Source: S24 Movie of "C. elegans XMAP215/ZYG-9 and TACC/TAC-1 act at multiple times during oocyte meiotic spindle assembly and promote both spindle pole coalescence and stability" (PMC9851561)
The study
The authors use fast-acting temperature-sensitive mutants, which work at 15°C and lose function at 26°C, to ask when during oocyte meiosis the microtubule regulators ZYG-9 (XMAP215 family) and TAC-1 (TACC family) are needed. Oocyte spindles have no centrosomes.

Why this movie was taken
It belongs to the metaphase upshift experiments, in which the temperature is raised after a bipolar spindle with aligned chromosomes has formed. It shows one zyg-9(or634ts) oocyte inside a whole living worm, by spinning disk confocal microscopy displayed as a 3D Imaris view. GFP::TBB-2 (beta-tubulin, apparently teal) marks microtubules; mCherry::H2B (histone, magenta) marks chromosomes. The orange sphere is an added symbol marking the upshift, not a structure. The movie runs from the upshift to the start of meiosis II and includes a rotation of the 3D view, so some motion is a change of viewpoint. Stacks were taken every 10 s; playback is 10 frames per second; no clock is visible in the frames supplied. Scale bar 1 µm.

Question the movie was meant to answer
What happens to the spindle and the chromosomes, and where are the chromosomes at the start of meiosis II, when ZYG-9 is inactivated at metaphase of meiosis I?

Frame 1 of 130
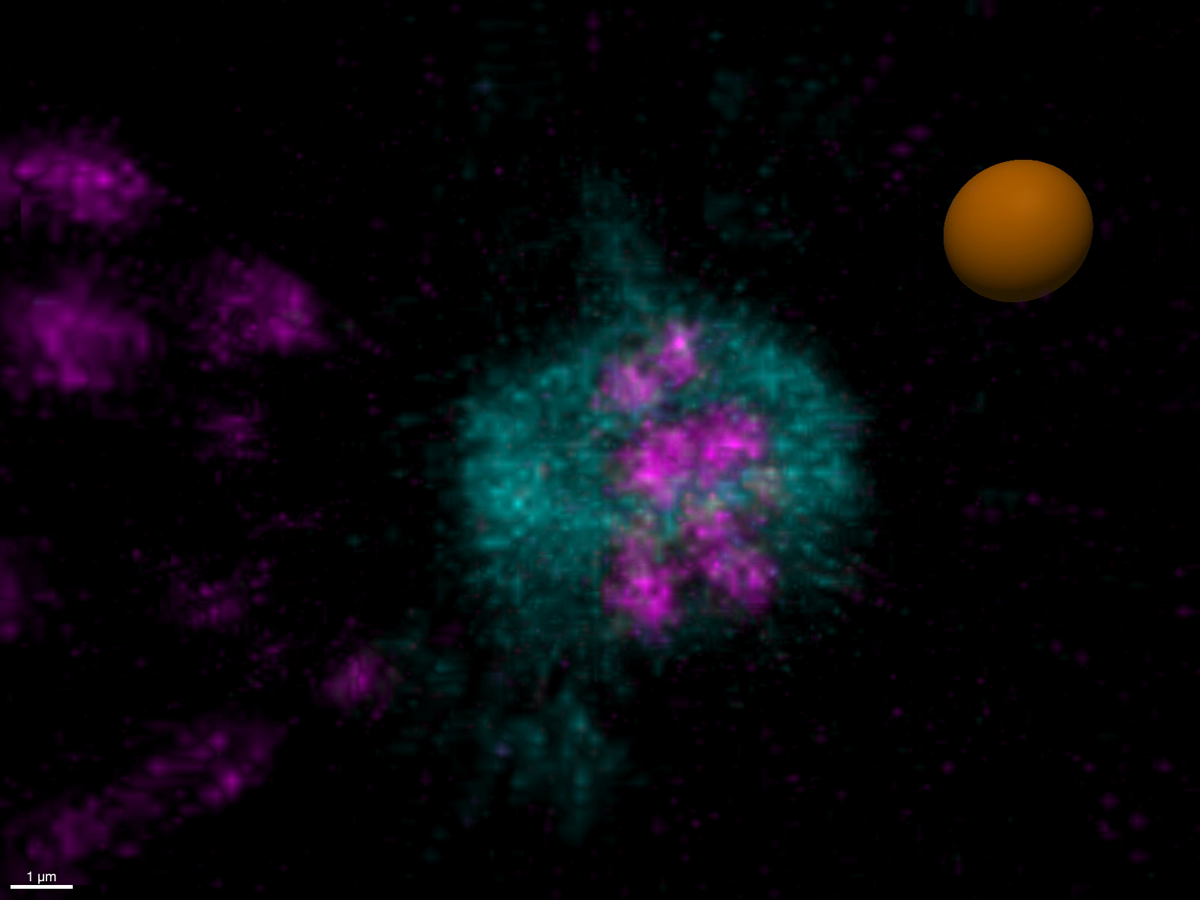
This oocyte has assembled a bipolar meiosis I spindle without centrosomes, and its chromosomes lie between the two poles. GFP::TBB-2 is concentrated in two microtubule masses on either side of the mCherry::H2B signal, across a spindle about 6 µm long. The chromosomes form several lobed clumps in a loose band across the middle, consistent with the six bivalents expected here, though overlap prevents a firm count. Fainter tubulin extends beyond the spindle's sides, probably microtubules in the surrounding cytoplasm or cortex. The histone signal away from the spindle probably belongs to other nuclei in the worm.

In C. elegans oocytes generally, microtubules assemble around the chromosomes and motors and crosslinkers gather them into poles. The spindle then shortens and rotates to point one pole at the cortex; homologs separate at anaphase, one set enters a polar body, and the other stays for meiosis II.

XMAP215 proteins promote tubulin addition at microtubule ends, and TAC-1 is ZYG-9's partner. Because the upshift comes after bipolarity is established, the experiment asks whether ZYG-9 is still needed to maintain the poles and segregate chromosomes. This frame is effectively the starting condition: organization built while ZYG-9 worked, with no defect yet attributable to its loss.

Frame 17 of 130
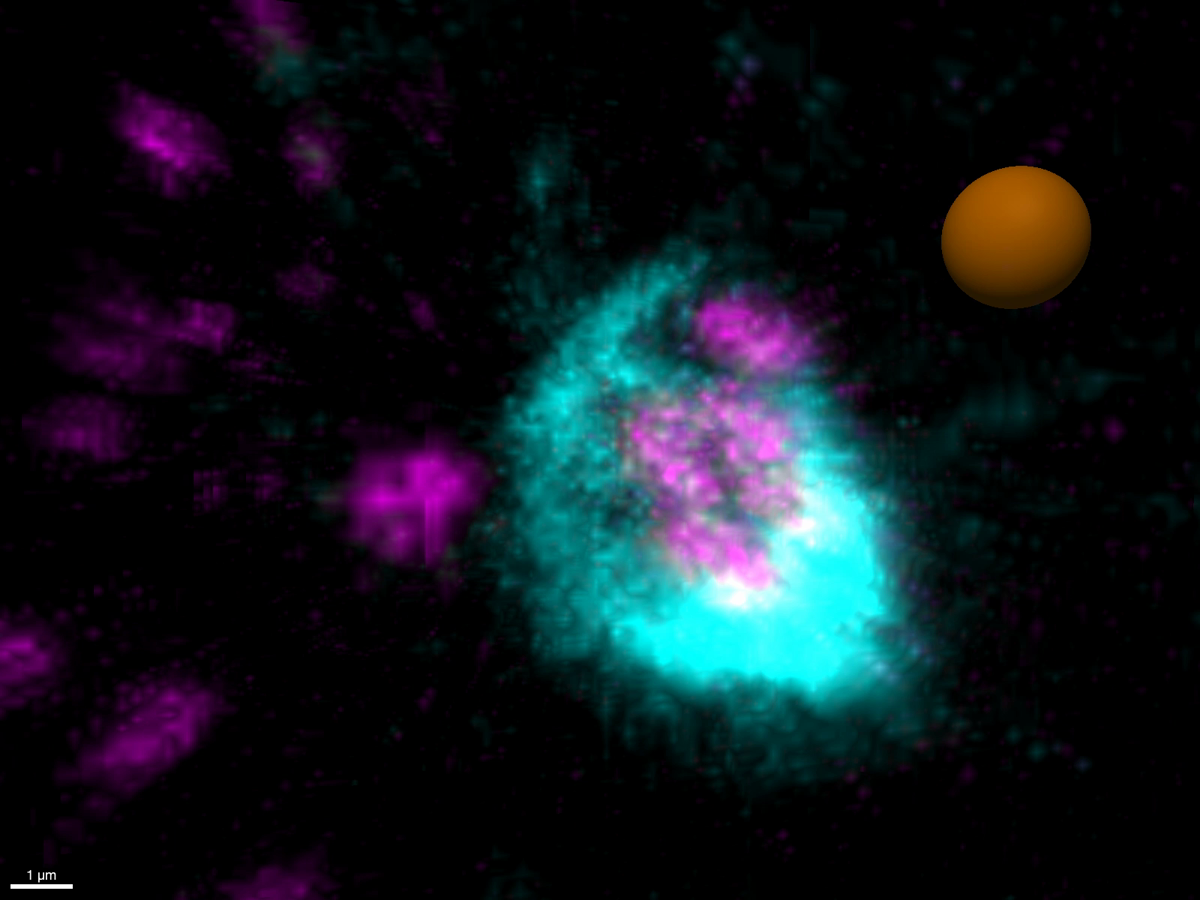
The spindle is losing its balanced two-pole layout, and its chromosomes are leaving their shared band without separating. For about two minutes two GFP::TBB-2 masses still flank the chromosomes, but neither stays a tidy pole. From about 40 s one mass trails an extra arm of tubulin past the end of the chromosome band. At about 1.5–2 min the opposite mass stretches outward, lengthening the spindle from about 7 to 9–10 µm, and one histone clump streaks toward it and ends within its outline. About six clumps can then be counted, as expected for bivalents. In oocytes arrested in metaphase I, poles split within minutes of ZYG-9 loss (PMC9757581), so the extra arm is probably a pole coming apart, although movement of the oocyte during a stack could also stretch or smear the spindle.

The spindle then shortens again. Its tubulin becomes densest along one side of the chromosomes, with a weaker arc around the other, and most chromosomes regroup into one cluster with a separate clump at the spindle's edge. Two parting sets are not visible, so there is no sign of anaphase. Histone and neighbouring signal brighten along with the spindle, so the rise in tubulin does not prove extra assembly; its asymmetry is the better evidence, though a tilted spindle could exaggerate it.

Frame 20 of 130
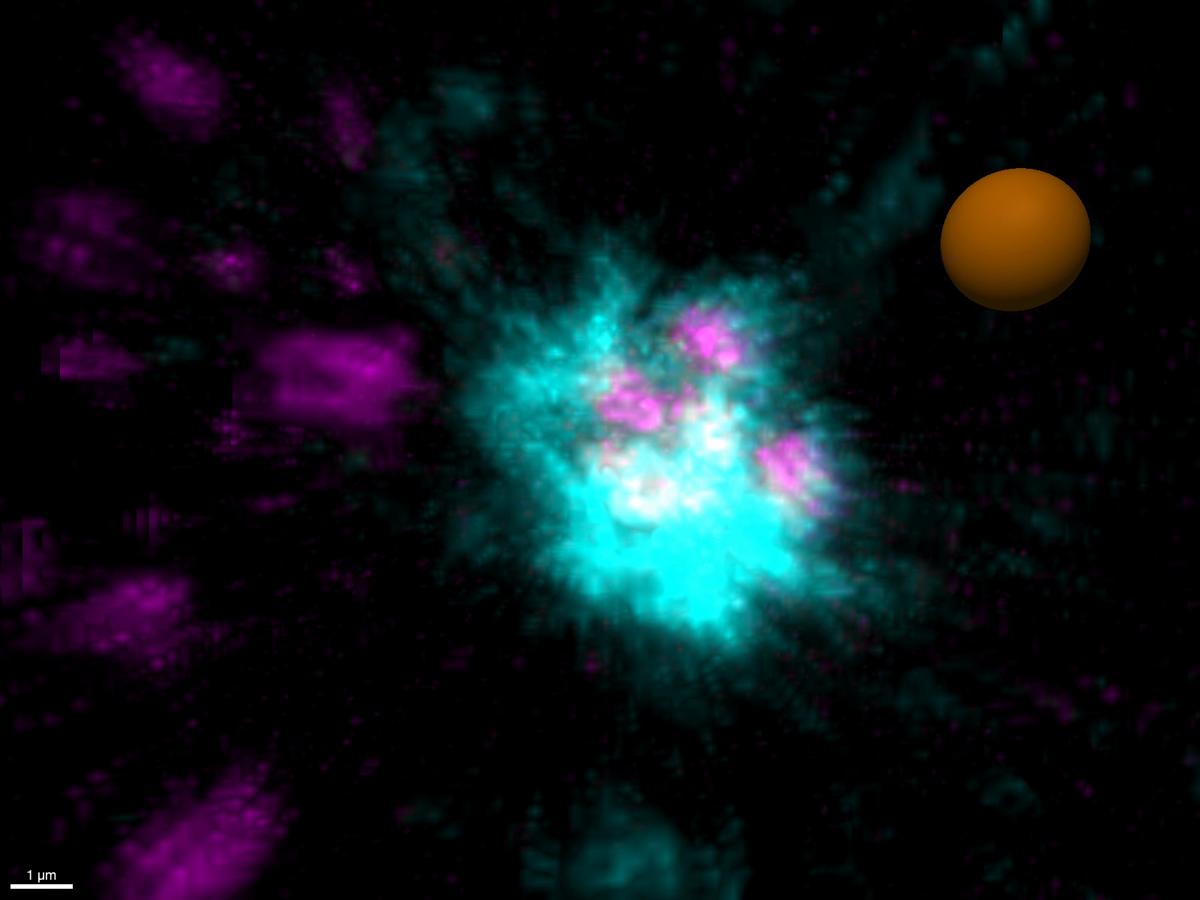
Another chromosome is leaving the central group, while the spindle microtubules draw into a more compact, one-sided mass. Over about 30 s, if each frame is one stack, one histone clump parts from the cluster and comes to stand at the flank of the dense tubulin, and the earlier outlying clump persists. The others, about four, keep a tight ring-like cluster; part of it overlaps the bright GFP::TBB-2, which makes the cluster look more broken than it is. The weaker tubulin arc becomes a ragged patch beside the dominant mass, so the opposing pole is poorly defined but not clearly gone.

The added sphere barely moves, so a deliberate camera rotation is unlikely, although the oocyte or spindle may still be turning and neighbouring nuclei do shift. Turning alone could bring a hidden chromosome into view, but single chromosomes leaving a common plate would also fit weakened pole balance after ZYG-9 inactivation, with disorganised microtubules pulling them unequally. The clumps do not form two opposed sets, so this does not look like anaphase.

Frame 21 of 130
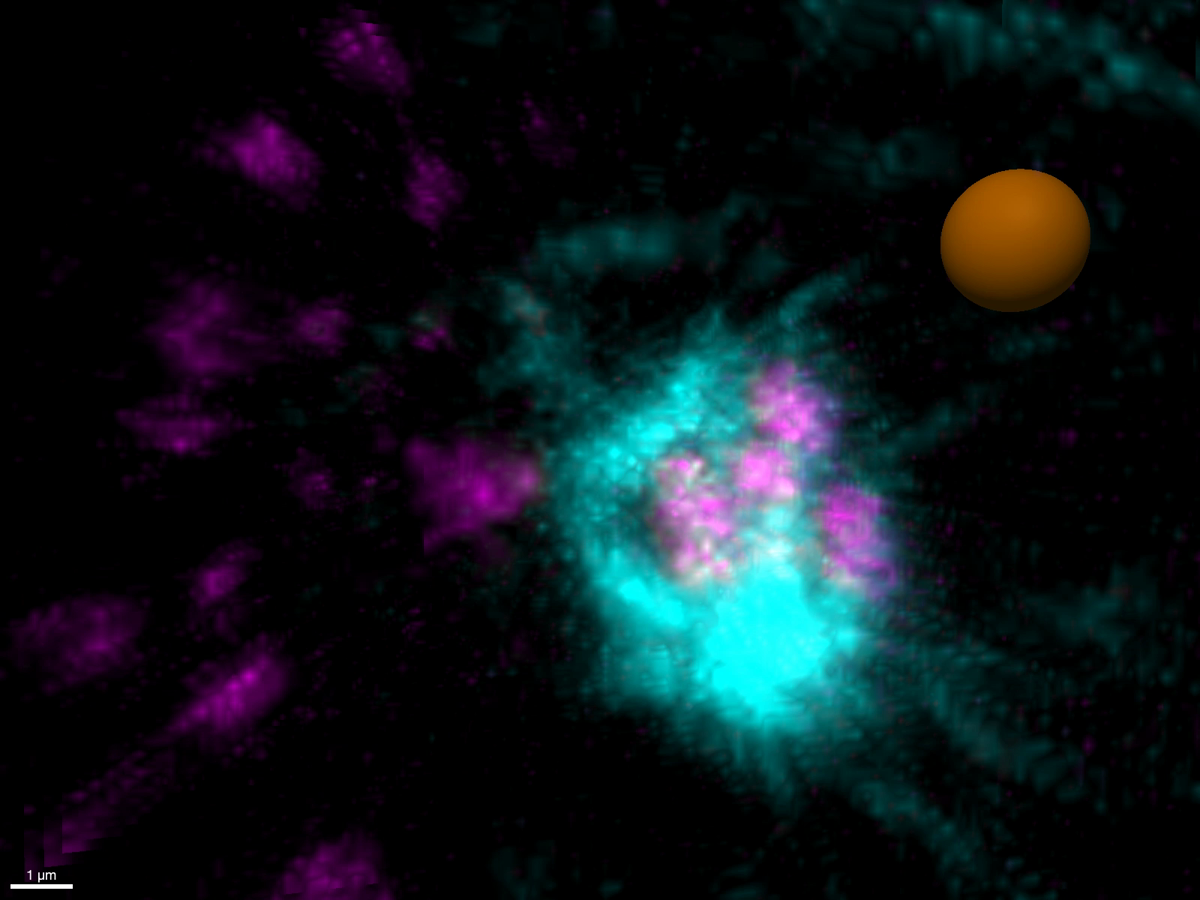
The oocyte still has a lopsided spindle, but its weaker microtubule mass has not dissolved. A curved band of GFP::TBB-2 runs around one side of the chromosomes and nearly joins the dense mass, so the chromosomes sit in a lopsided cup of microtubules.

Chromatin that overlapped the dense tubulin now lies mostly clear of it: one elongated clump, perhaps two bivalents, lies inside the cup, with three others beside it or near its open side. They remain uneven, without two opposed sets, so anaphase is still not evident.

Neighbouring nuclei and the spindle shift together, so the worm probably moved. A slight tilt or motion during the stack could account for much of this apparent rearrangement in about 10 s. The more durable finding is unequal microtubule density, which fits weakened pole balance without ZYG-9 but does not prove it.

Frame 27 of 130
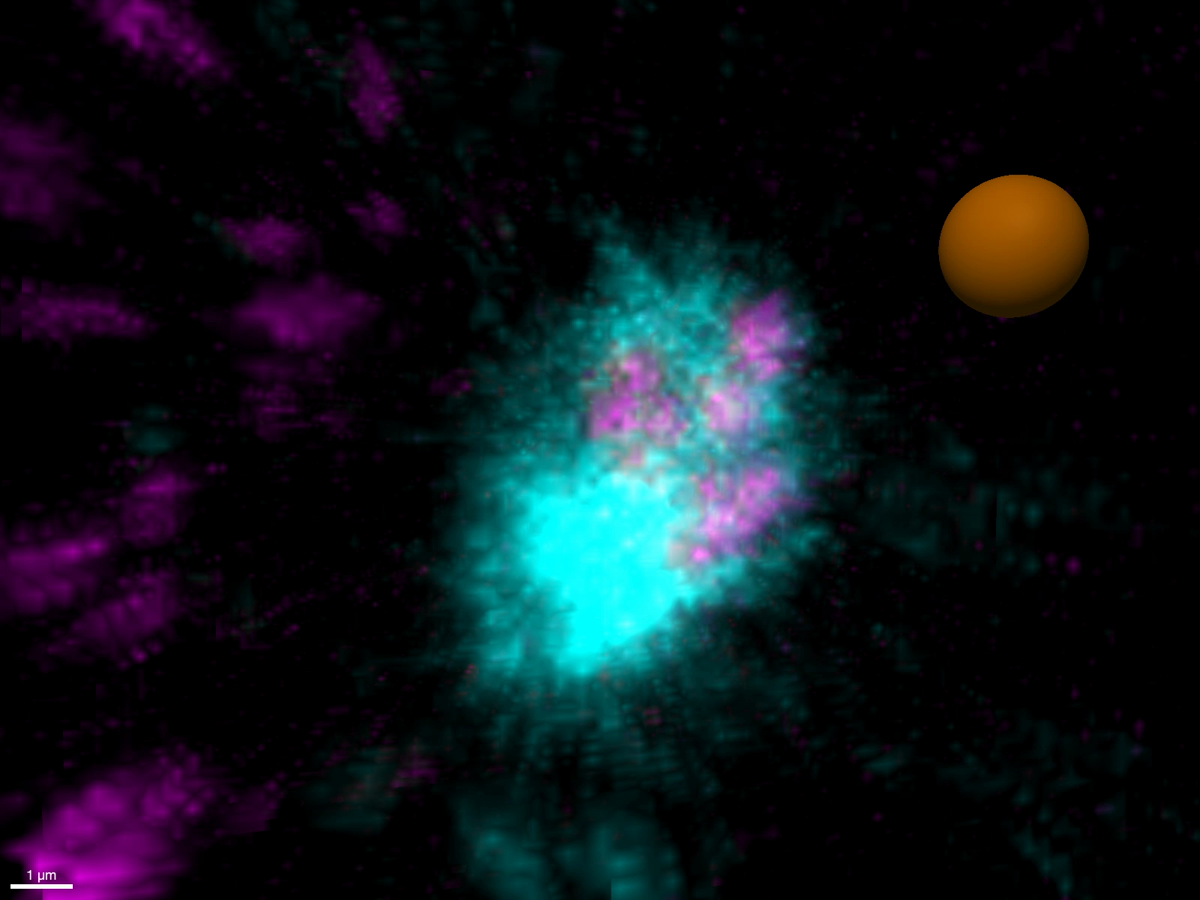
The oocyte keeps one dominant microtubule mass and a weaker counterpart, which changes shape without clearly losing tubulin. Across about a minute, the dense GFP::TBB-2 mass persists to one side of the chromosomes. The curved band opposite remains recognisable for most of that time, then spreads into a looser mesh around the chromatin. The average signal over that side hardly changes, so the mesh is better read as loosened or differently angled microtubules than as a disassembling pole. Because the imbalance survives repeated changes in apparent orientation, it looks less like a momentary tilt, though a second pole hidden in depth is still possible.

The chromosomes stay unevenly placed: several clumps gather in the weaker mesh, while others briefly overlap the dense mass and end along its flank. They form no two opposed sets, so anaphase is still not evident. The spindle's travel is mostly shared with neighbouring nuclei and probably reflects worm movement.

Without ZYG-9, microtubules may be held together mainly at one pole while the other stays poorly focused. Redistribution of existing microtubules and unequal assembly would look alike here.

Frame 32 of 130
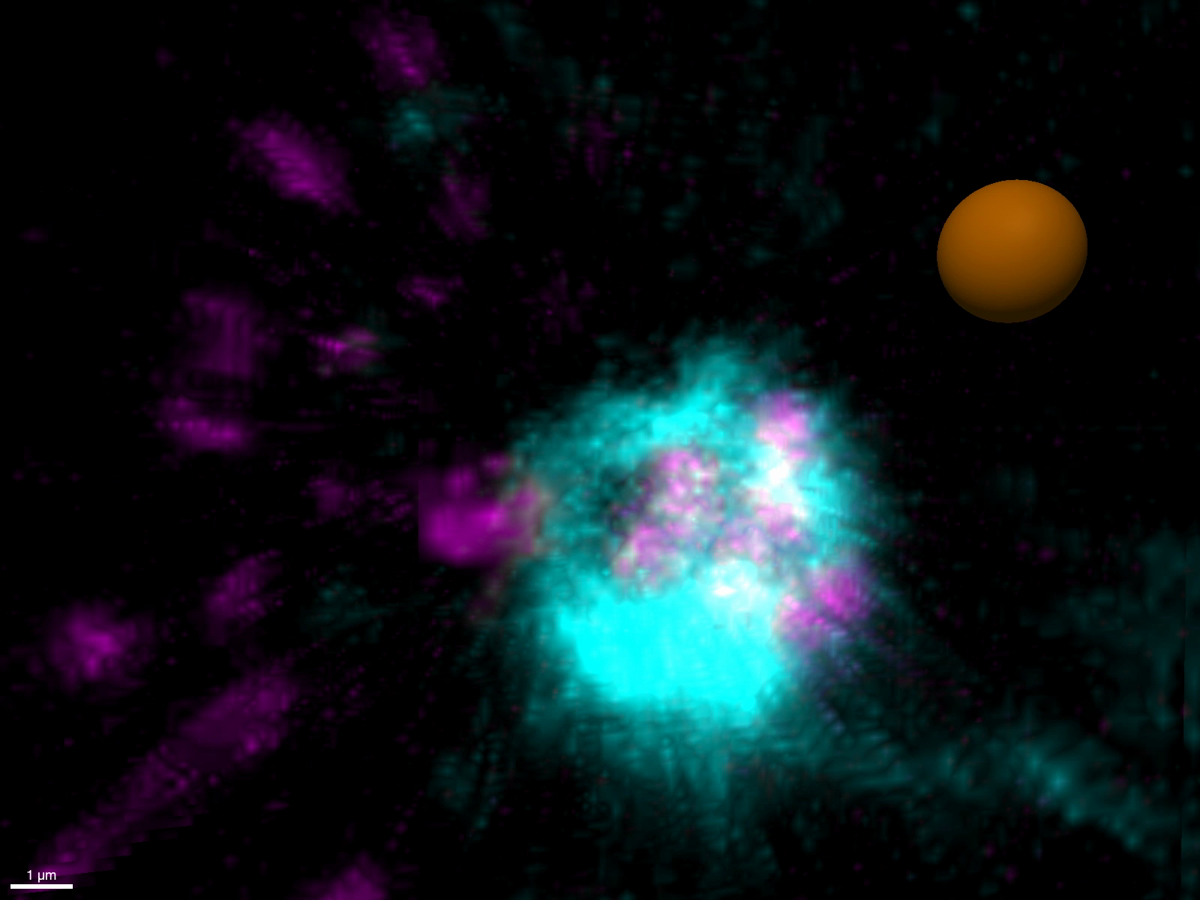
The oocyte's spindle stays lopsided, but its weaker side is gaining tubulin. Over about 50 s, GFP::TBB-2 gathers into a brighter arc across from the dense mass, and the average signal on that side rises by about a third, leaving the chromosomes in an uneven shell of microtubules. The dense mass meanwhile widens into a broad cap without a matching rise, although its brightest part is clipped in the display and small changes there would be hidden. Without ZYG-9, this mass probably still holds microtubules together but does not focus them into a tight pole.

The chromosomes remain scattered: an elongated clump sits in the interior, others line one flank, and one region increasingly overlaps dense tubulin. That overlap could mean chromatin is being drawn toward the dominant mass, or simply lies in front of it. No opposed sets have formed, so anaphase is still not evident.

The whole spindle looks shorter and rounder, but neighbouring nuclei also shift relative to it, so tilting could mimic pre-anaphase shortening. The large histone body now touching its side approached from among those nuclei and is probably one of them, not a lost chromosome.

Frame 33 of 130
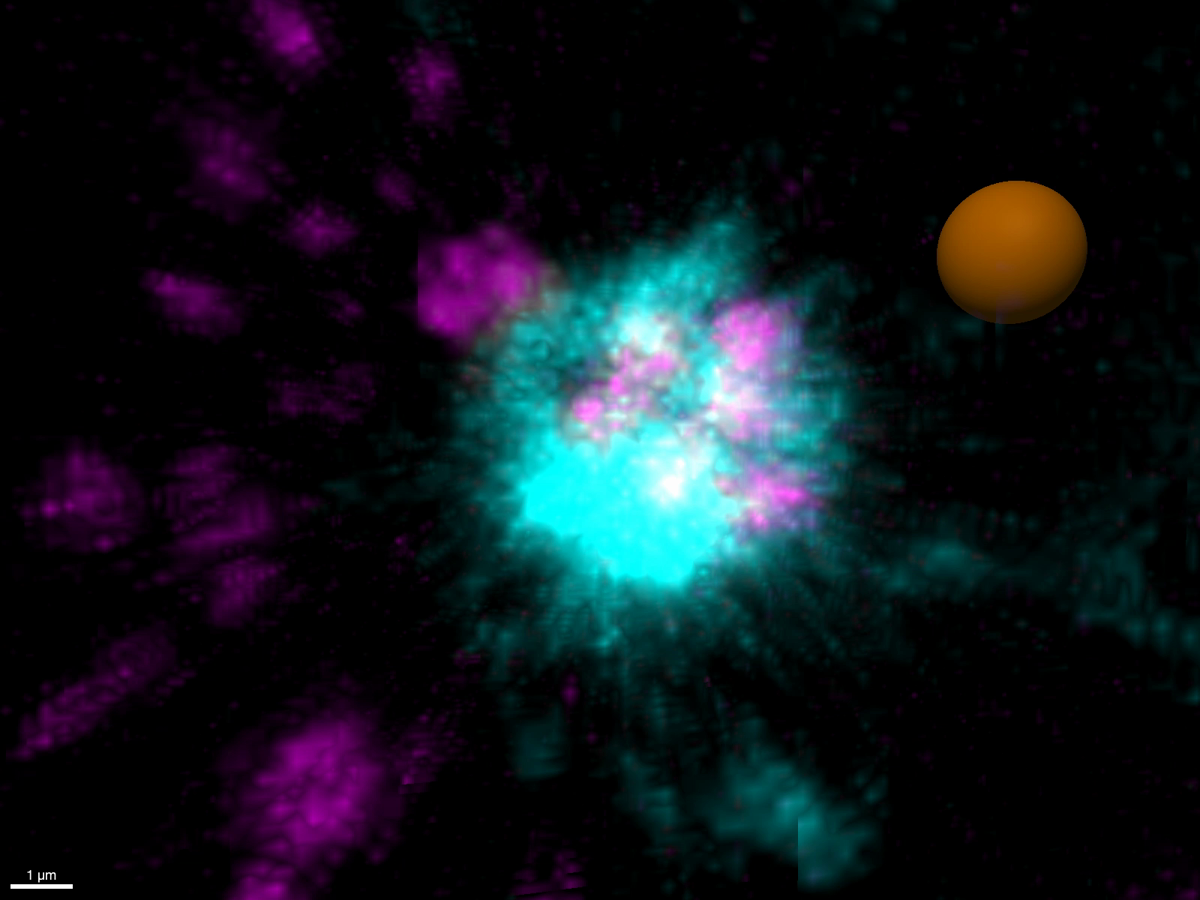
The oocyte's spindle keeps its one-sided organization across this single step, about 10 s, and its chromosomes still have not separated. The dense GFP::TBB-2 mass remains a broad cap under the chromosomes, so the unequal microtubule distribution holds even as the spindle is displaced. The weaker arc opposite looks patchier, with one bright spot where it overlaps chromatin. Given how often this arc has faded and returned, that is not evidence of further disassembly.

The same chromosome pattern persists: an elongated group inside the shell, three clumps along one flank, and one patch overlapping the dense mass. That overlap has not clearly deepened, so chromatin being drawn into the dominant mass remains unproven.

Most neighbouring nuclei shift the same way as the spindle, which points to worm movement. The large histone body at its side travels farther and slides along the spindle's edge, strengthening the view that it is a separate nucleus and not a lost chromosome.

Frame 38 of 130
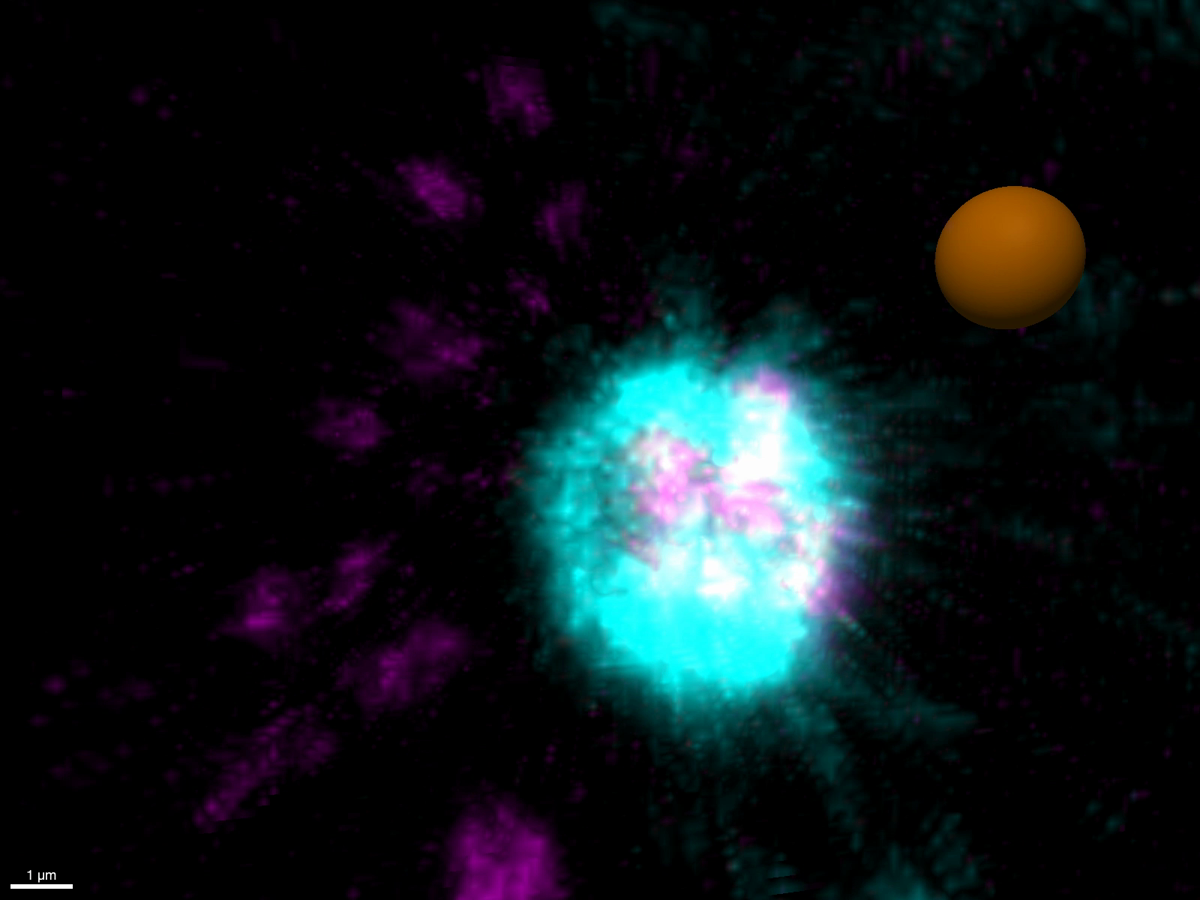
The oocyte's spindle is filling in its weaker side, so tubulin is again dense on both sides of the chromosomes. Over about 50 s, GFP::TBB-2 in the weaker arc brightens steadily into a broad second mass nearly as bright as the first. The body is already rounded and grows slightly, to a dense region about 6 µm across. Only in the last step does it draw in, to about 5.6 µm, and the loose fringe fades; surrounding tubulin dims in that same step, so depth may account for part of the loss. During the earlier rise the surroundings do not brighten to match, so microtubules are probably becoming more densely packed around the chromosomes. The spindle is unequal but retains two sides, neither tightly focused.

The chromosomes gather with it. The outlying flank clump ends against the microtubule edge, and others overlap dense tubulin, but no opposed sets form. In normal oocytes, spindles shorten and gain tubulin density before anaphase, so this may be that step beginning with poorly organised poles.

The large histone body fades at the spindle's side and disappears, as expected for a separate nucleus passing behind it or out of the imaged volume.

